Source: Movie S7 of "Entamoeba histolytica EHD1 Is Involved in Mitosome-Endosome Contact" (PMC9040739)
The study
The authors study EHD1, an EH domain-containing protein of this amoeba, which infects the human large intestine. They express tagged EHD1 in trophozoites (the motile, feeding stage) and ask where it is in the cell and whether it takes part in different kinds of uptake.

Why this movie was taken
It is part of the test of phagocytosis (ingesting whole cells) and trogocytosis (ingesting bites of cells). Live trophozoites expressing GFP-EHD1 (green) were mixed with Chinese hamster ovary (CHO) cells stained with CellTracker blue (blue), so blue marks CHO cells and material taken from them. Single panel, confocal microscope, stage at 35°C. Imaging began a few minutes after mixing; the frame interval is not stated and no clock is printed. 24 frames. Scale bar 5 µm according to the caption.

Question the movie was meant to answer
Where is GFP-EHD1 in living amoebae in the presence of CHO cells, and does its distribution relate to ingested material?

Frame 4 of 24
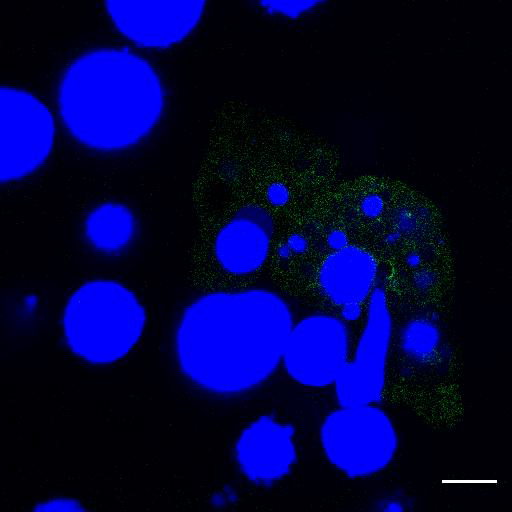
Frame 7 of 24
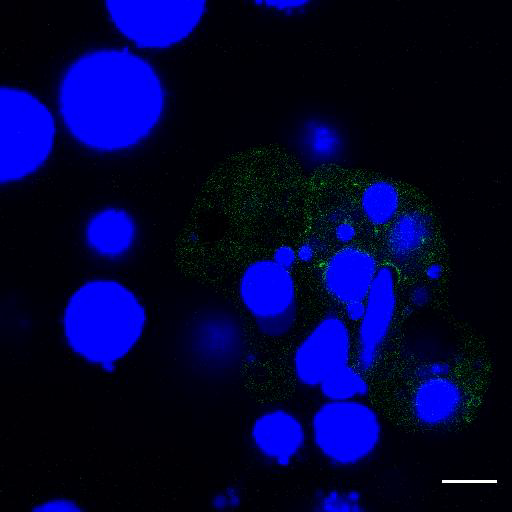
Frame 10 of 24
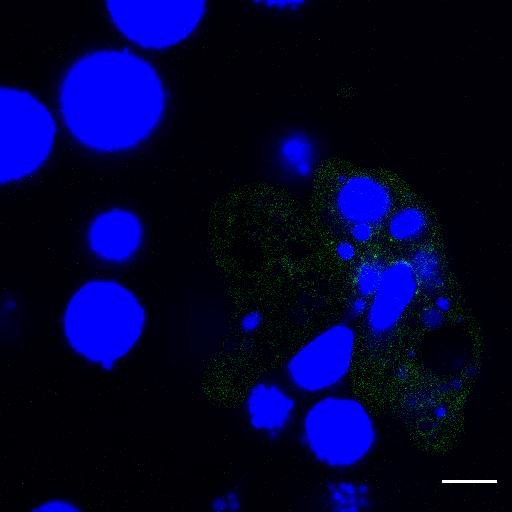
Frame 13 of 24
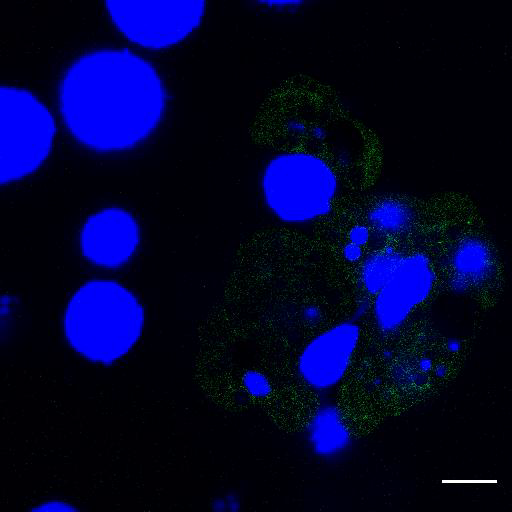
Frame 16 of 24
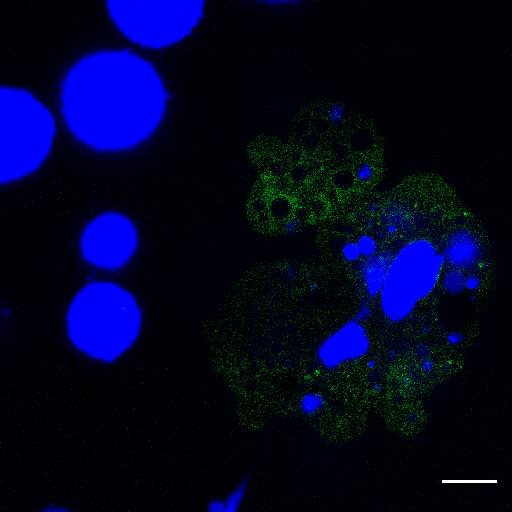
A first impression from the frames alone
The ingested bite seems to keep a polarity: EHD1 returns to the end that was the cup's inner tip. Seen: EHD1 caps the inner tip while the cup is open. After separation the bite rounds and tilts, yet the partial rim (frames 9-10 and 16-19) and the late cluster (frames 20-24) lie mainly at the same end, with some label on a flank. The tail end shows no clear enrichment. Inference: the vacuole may retain a membrane domain inherited from the cup, or that pole may simply face a persistent endosome-rich region of cytoplasm. Those are different mechanisms.

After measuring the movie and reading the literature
EHD1 stays on one end of a bite
In one bite taken by one amoeba, the membrane protein EHD1 is strongest at the end that went in first in 18 of 18 frames, but the bite hardly turns and that end faces cytoplasm rich in EHD1 spots, so it is not shown that the bite remembers its entry direction.

The test that would decide the interpretation cannot be made here: the bite turns by only 25°, there is one optical plane, and none of five other movies follows a bite of known orientation. What follows concerns one bite in one amoeba.

Seen: as the amoeba draws in a finger of a CHO cell, GFP-EHD1 forms an arc over the inner end of the cup, at first separated from the prey by a blue-free gap. The finger separates and becomes an oval vacuole. In frames 7-24 the former tip was the brightest sector in 18 of 18 frames, at 1.7-5.3 times cytoplasm, where shuffled pixels give about 1.25; the tail was at or below 1.27. The label pointed to within 18° of the tip. A second measure agreed. The right flank is labelled too.

The 'return' is unreliable. Between frames 16 and 17 distant extracellular CHO sections shrink together, one by nearly half, so the focal plane moved, and the tip rim doubles in that step. Some rim is visible in frame 16, but fading and recovery cannot be read as a time course.

Untested: why. One idea is that the tip faces vesicle-rich cytoplasm. Spots are more frequent beyond the tip than beyond the tail in every frame, the late cluster extends outwards, and a flank spot lies between bite and vesicle. But this idea also failed a check: outside the tip, nearby spots do not predict the rim (rho 0.11), and the left side has more spots than the right in 18 of 18 frames although the right rim is brighter in 14 of 18. Specific vesicle contacts could still explain it; I did not count them.

The memory idea gains from that failure and from frames 17-24, where label scatter is 7° relative to the bite and 12° relative to the image. It loses because all frames together show no difference (8.7° and 9.8°), and because a second inward-pointing fragment has an unlabelled tip (0.4-1.1, against 1.5-3.3 for the bite in the same frames). In Movie S3 a macropinosome and in Fig 9 a small trogosome are ringed all round.

The paper already shows EHD1 at the cup base (Fig 9) and reports patches where phagosomes or trogosomes meet other vesicles, citing this movie. What remains is the link between the two on one bite. AGC kinases, by contrast, leave new trogosomes.

I favour vesicle contact (about 45%) over an inherited domain (about 25%). Bites rotating by more than 90° in 3D would decide.

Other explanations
1. Membrane domain inherited from the cup tip (about 25%). For: same pole 18 of 18 frames; surroundings fail to predict the rim outside the tip; label covaries with bite axis (r 0.76 in frames 7-16, 0.81 in 17-24), and in frames 17-24 scatter is smaller in the bite frame (7°) than in the image frame (12°). Against: over all frames the two are indistinguishable (8.7° and 9.8°); n is 1; flank label is also present; a second fragment's inner tip is unlabelled (0.4-1.1 in frames 9-16) where the bite, by the same shell measure and in the same frames, gives 1.5-3.3. That fragment may be at another stage and its right flank does reach 1.2-2.1 in frames 11-16.

2. Curvature, or tail membrane altered by scission (about 15%). EHD proteins bind curved membrane (established). Against: the narrower tail is not enriched. Untested otherwise.

3. Optical artefact as whole cause (about 5%): focus jump at frame 17, blue saturation, compression. Against: a blue-edge effect should mark both poles, and the cap precedes the jump. Focus does undermine the claim of loss and return.

The remaining 10% is for causes not considered here.

4. Label faces the nearest plasma membrane: rejected. Spread between the two directions is 98°, though in frames 17-24 both lie on the right-hand side.

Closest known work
Nearest: PMC9040739 (source, opened): same cup-base label and contact patches, same movie. Left as new: only that on one followed bite the post-closure label lies at the former cup tip.
PMC5524646 (passages opened): GFP-EhAGCK1/2 in live trogocytosis tunnels, lost from new trogosomes. Same process; differs because EHD1 is still seen at one pole of the bite.
PMC4752818 (passages opened): dynein clusters into lipid microdomains on maturing phagosomes. Same kind (patchy phagosome membrane); cup orientation not mentioned in the passages read.
PMC3694848 (not opened, abstract opening only): BTK and Vav1 cuffs on hyphal phagosomes; asymmetry along an elongated phagosome, absent from mature ones.
PMC8325962 (not opened, abstract opening only): JIP4 on tubulating subdomains of macropinosomes.

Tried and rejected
- Bite-fixed versus image-fixed test over frames 7-24: no power (axis range 25°). A geometric version gave r 0.84, but an elongated outline pulls directions towards its poles, so it was set aside.
- General vesicle-rich surroundings as sole cause: fails outside the tip.
- Nearest plasma membrane as the cue: rejected.
- Blue-threshold masks for frames 7-16 merged the bite with its neighbour; replaced by ellipses on the green void, started from hand-placed ends.
- Other blue vacuoles as a null: 40 object-frames, median rim maximum 2.35, scattered directions, entry orientation unknown. Single-angle maxima there reach 4.6, so bright rims are not unique to the bite.
- Automated ring measurement in Movie S3 failed; visual only.
- Counting individual vesicle contacts was not done: too noisy, one plane.

